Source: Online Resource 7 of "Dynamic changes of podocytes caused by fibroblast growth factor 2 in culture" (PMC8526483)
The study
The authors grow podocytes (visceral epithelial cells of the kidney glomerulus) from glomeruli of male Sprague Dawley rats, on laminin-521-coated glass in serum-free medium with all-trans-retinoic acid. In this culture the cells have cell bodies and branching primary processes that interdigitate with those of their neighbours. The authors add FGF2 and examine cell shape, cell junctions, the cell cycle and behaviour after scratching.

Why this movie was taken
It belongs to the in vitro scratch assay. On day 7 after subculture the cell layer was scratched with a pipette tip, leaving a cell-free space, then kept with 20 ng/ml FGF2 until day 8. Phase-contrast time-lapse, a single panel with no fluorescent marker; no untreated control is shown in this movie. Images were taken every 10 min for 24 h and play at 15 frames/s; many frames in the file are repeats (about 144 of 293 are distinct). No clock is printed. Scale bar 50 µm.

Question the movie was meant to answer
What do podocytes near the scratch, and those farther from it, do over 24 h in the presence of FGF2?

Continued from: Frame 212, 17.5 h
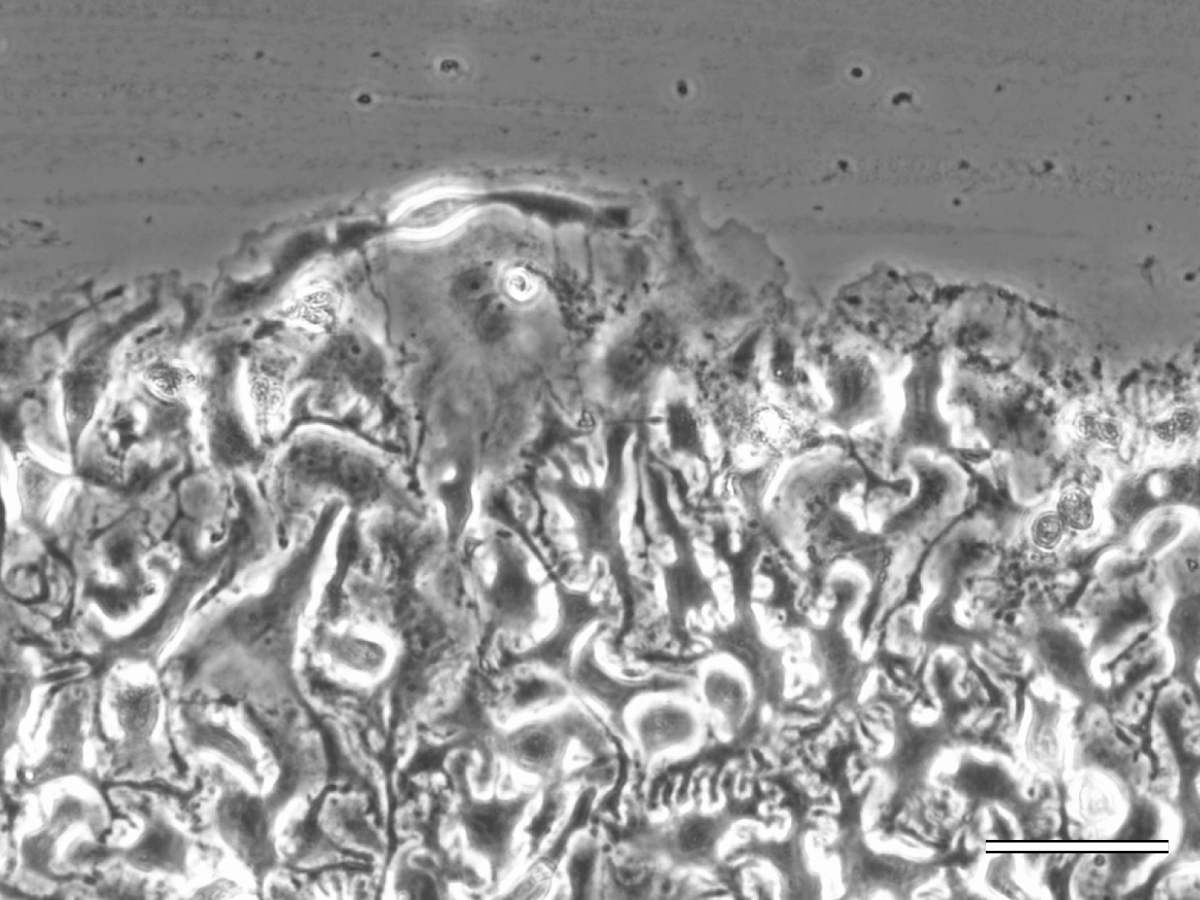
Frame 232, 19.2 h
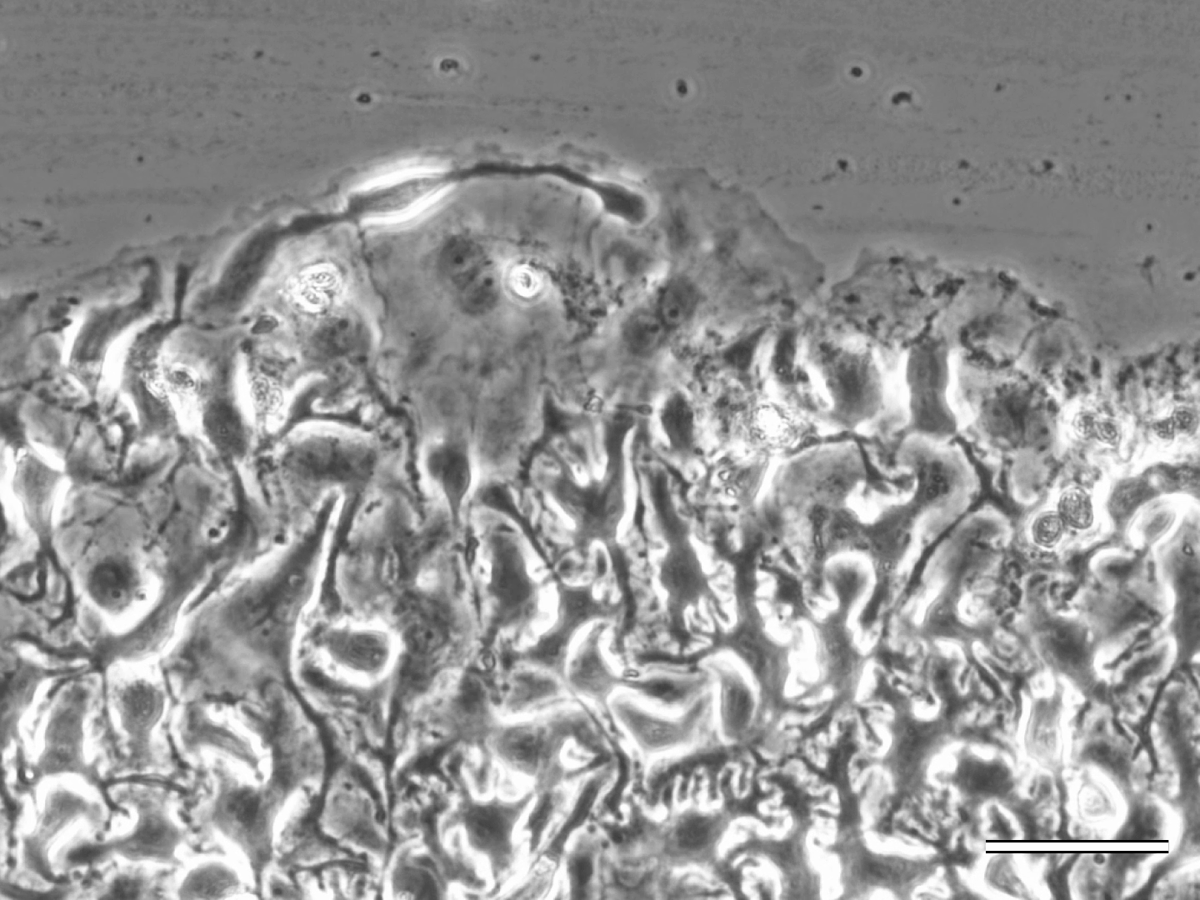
The wound front now advances as several neighbouring podocytes, with flattening continuing behind it. The leading podocyte carries its arched body about 8 µm into the gap behind a thin rim. Its haloed hump shifts roughly 10 µm along the arch and elongates, mostly after 18.6 h, so the cell is probably easing its contraction and redistributing its body. Thin lamella also widens along that flank of the wound, though its owner is unclear.

The adjacent sheet extends about 10 µm, nearly meeting the debris-capped front, and its nuclear region follows. The binucleate podocyte's nuclei advance about 8 µm, while a teardrop-shaped body with a fine trailing tail thickens behind it.

Several rows back, one podocyte replaces its folded border with a smooth edge and exposes a round nucleus by about 18.4 h, so loss of interdigitation is no longer confined to the margin. The two lobes that separated earlier become angular and concave but stay apart. Daughter cells settling after division would look like this, and so would two cells that had merely been pulled apart, so the question stays open. Many deep combs remain intact.

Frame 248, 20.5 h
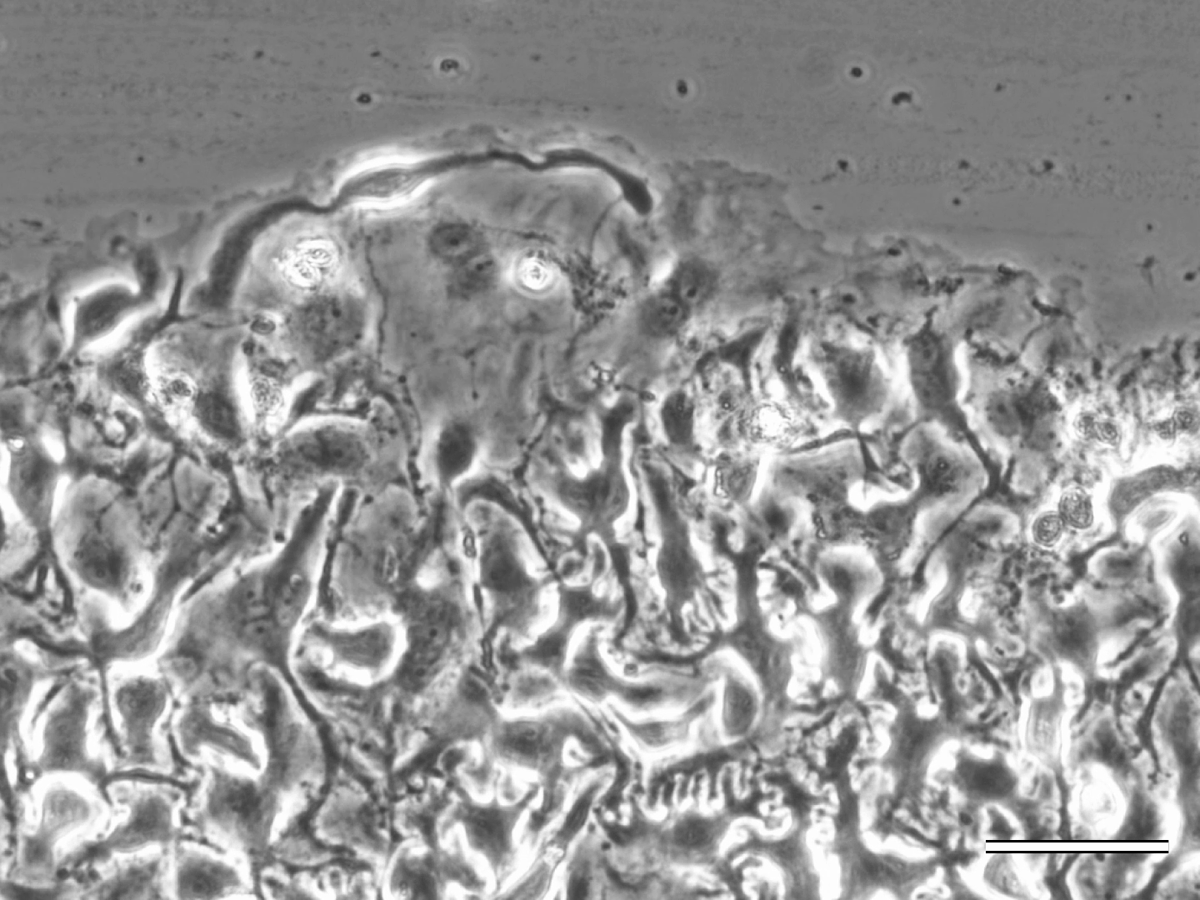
The wound-edge podocytes are joining into a more continuous front. The sheet beside the leader spreads sideways until its lamellipodium meets the debris-capped front, filling the notch between them by 20.5 h. Its dark nuclear region, now apparently two nuclei, follows by about 6 µm. Contact need not mean a new junction, which phase contrast cannot establish.

The leading podocyte's arch creeps only a few micrometres. On its other side, a ruffled lamella advances several micrometres while an elongated marginal cell shortens into a compact, haloed body, mostly after 19.8 h; rear release with actomyosin contraction probably explains this. Behind the binucleate cell, the teardrop-shaped body loses most of its fine tail, rounds up and shifts about 5 µm woundward, so it too is probably freeing its rear.

Several rows back, the smooth-edged podocyte loses halo around its nucleus as it flattens further, and a neighbour's nucleoli become clearer. Many deep combs hold, and no division is visible.

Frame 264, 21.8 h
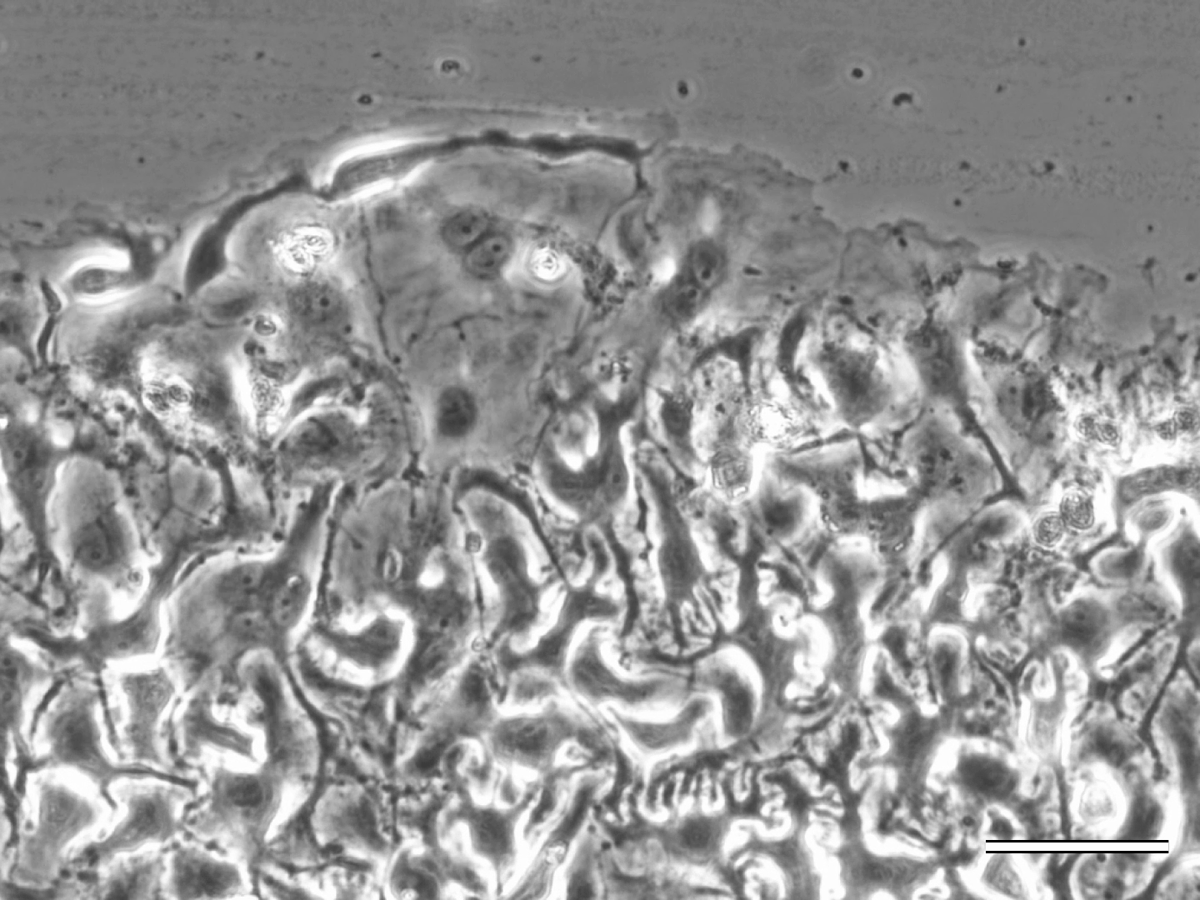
The wound-edge podocytes keep moving as a loosely coordinated front, with cells from behind spreading into the space they leave. The leading podocyte's arch advances about 5 µm, and its hooked end swings roughly 10 µm woundward, leaving the arch straighter with only a thin trailing strand; rear adhesions there are probably giving way. Ahead of it, a thin lamella widens along the gap. On its other side, the compact marginal podocyte moves about 10 µm forward, and a smooth, low sheet fills in behind it.

The binucleate cell's nuclei advance about 5 µm. The teardrop-shaped body behind it moves about 10 µm and pales into a round nucleus within a flat cell, so my rounding reading was incomplete: this podocyte is spreading. A fine seam emerges between the two after about 20.9 h, suggesting a simple border, though not proving a junction.

The adjacent sheet's paired nuclei also advance 6–7 µm. Farther back, one podocyte broadens behind a smooth edge, while many combs persist. No division is visible.

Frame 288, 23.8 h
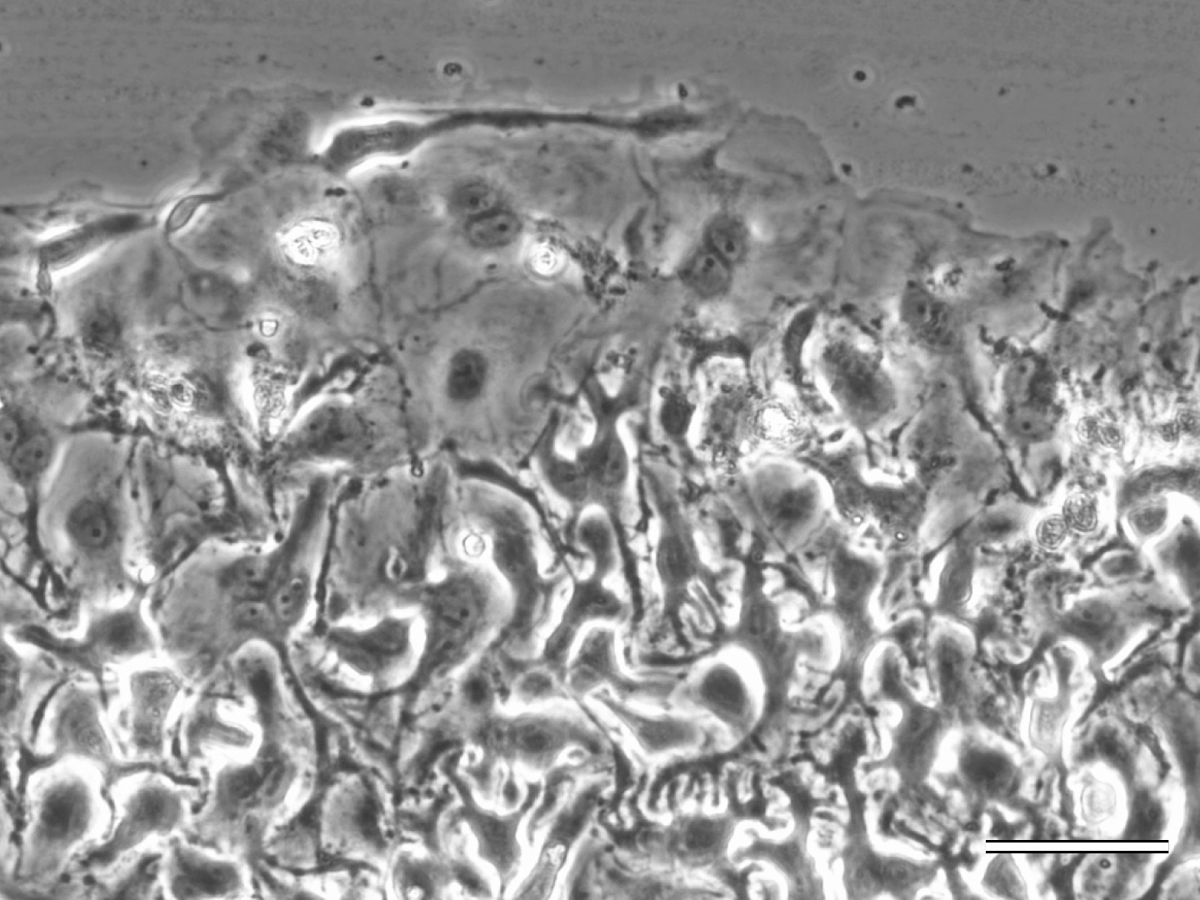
The wound-edge podocytes continue their uneven re-entry without sealing the gap. Next to the leading podocyte, a club-shaped body thins from about 22.5 h into a narrow, pale tail while a dark patch and a broad ruffled lamella grow ahead of it, reaching roughly 25 µm beyond the old edge. The cell is probably transferring its contents into the new front. By 22.8 h a clear space separates this cell from the leader's haloed body, so the earlier arch probably held two podocytes end to end.

The leading podocyte lengthens along the wound by about 15 µm and advances about 6 µm, its far end spreading into a flat, dark patch behind a new lamella; the compact marginal cell also elongates. Behind them, the paired nuclei and the formerly teardrop-shaped cell's nucleus move 8–11 µm, so whole cells are following. A curved seam within the flank sheet suggests overlapping or adjoining flat cells.

Farther back, one cell thickens into a haloed lobe. Comb borders remain in places, chiefly away from the leader, while many cells behind it now have smooth edges. No division is visible near the edge, so migration and spreading account for the re-entry observed here; FGF2's share remains untested without a control.

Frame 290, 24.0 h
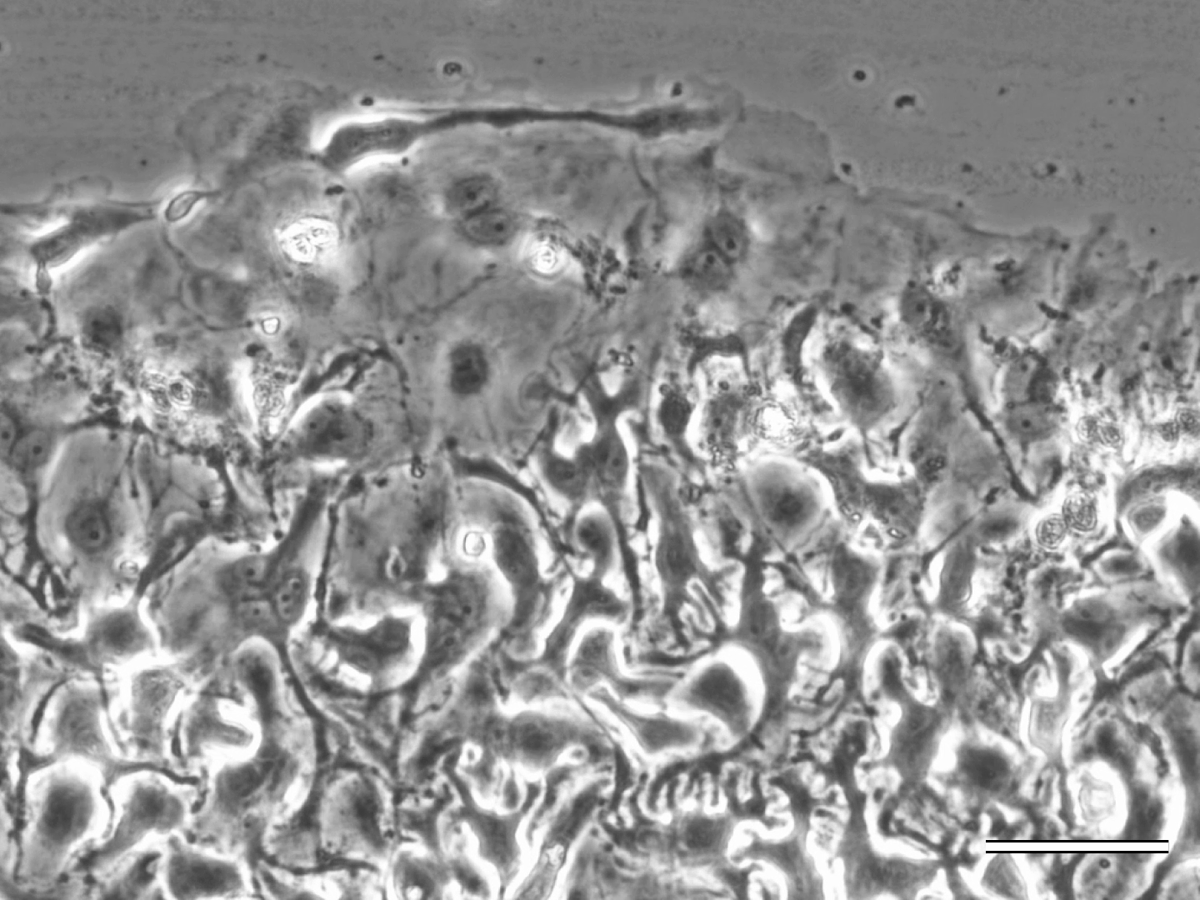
The wound-edge podocytes are still protruding when the recording ends. In this last short step, the ruffled lamella beside the leading podocyte gains roughly 3–4 µm, and the compact marginal cell loses some of its dark contrast and halo, probably as it flattens. Nuclei behind them barely move, as expected if actin-driven fronts change faster than cell bodies. A few rows back, a slender podocyte thickens into a darker spindle, so contraction and reshaping continue there too.

By 24 h, podocytes near the scratch have become flat, mobile cells with simpler borders. Those farther away stay in place but are no longer unchanged: combs and tall bodies survive in patches, while other cells have smooth edges and readable nuclei. The leading front averaged about 4 µm per hour after the first 9 h, without a sustained late speed-up, and the gap remains open. No division could be established, although the tall podocyte that split deep in the layer is a candidate. A free edge probably biases cells toward migration, but FGF2's contribution needs the untreated control.

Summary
Cultured podocytes hold a layer through interdigitating processes and laminin adhesions. Survivors of a scratch can re-cover bare surface by loosening borders, flattening and crawling. At 0 h the margin was torn and debris-strewn, with a tall, comb-bordered network behind. From about 3 h the edge crept forward at 2–3 µm per hour, and by 9.3 h it had crossed the debris fringe, while a cell behind it drew its nuclei into a fan, probably by actin-driven protrusion and actomyosin contraction. The front then averaged about 4 µm per hour, led by a binucleate podocyte that had lain along the margin from the start. By 15.6 h this leader had released its rear and become a haloed arch, while flat neighbours filled in behind. Neighbouring sheets met by 20.5 h, and whole cells followed. At 24 h the foremost front had advanced roughly 70 µm, about three quarters of it after 10 h; flanks gained less, some about half as much. Combs thinned at every depth shown, although some remained. One podocyte collapsed into granular remnants at 10.5–11.5 h. No division was established; one deep cell that split into two lobes near 15.9 h is a candidate.

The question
Podocytes near the scratch polarize, flatten, simplify their borders and migrate into the gap as an uneven, loosely coordinated front (9.3, 15.6, 20.5 and 24.0 h). Those farther away mostly stay in place but remodel slowly: fine comb-like structure falls by roughly a third even 100–145 µm from the original margin, several cells broaden and expose flattened nuclei, and others keep tall bodies or combs (0.0 versus 24.0 h). The movie answers the descriptive question clearly near the wound and partly farther away, because the deepest cells shown are still fairly close to it. It cannot show what FGF2 causes, since there is no untreated scratch. In the companion unscratched cultures, combs largely hold for 24 h without FGF2 or with 10 ng/ml but are widely lost with 40 ng/ml, so FGF2 could loosen deep borders without a wound at a sufficient dose; 20 ng/ml without a scratch is not shown.

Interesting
First, several flattened cells, including the leader, carry paired nuclei, and none of these pairs was seen to form. They were probably binucleate beforehand and only became readable on flattening. Rats given repeated FGF2 develop mitotic and multinucleate podocytes (PMC3624791), so incomplete division is a plausible origin. The deep cell that split in about 20 min might have divided, or might be one cell recoiling from another. I am fairly confident of the pairing, less of its origin. Nuclear and membrane labels with EdU, imaged from before scratching, would test both.

Second, the leading podocyte lies along the wound, about 110 µm long by 24.0 h, and moves sideways to its long axis. It might carry contractile tension across the front, though its shape alone does not show this. The shape is certain, the role speculative. Myosin imaging, laser cutting and traction measurements would help.

Third, two granular, probably dead bodies travel roughly 30–40 µm with the advancing cells, while similar ones elsewhere stay put. They could be stuck to the cells' upper surface or partly engulfed. Transport is clear; engulfment is a guess. Confocal stacks with a pH-sensitive label on the dead cells would distinguish these.

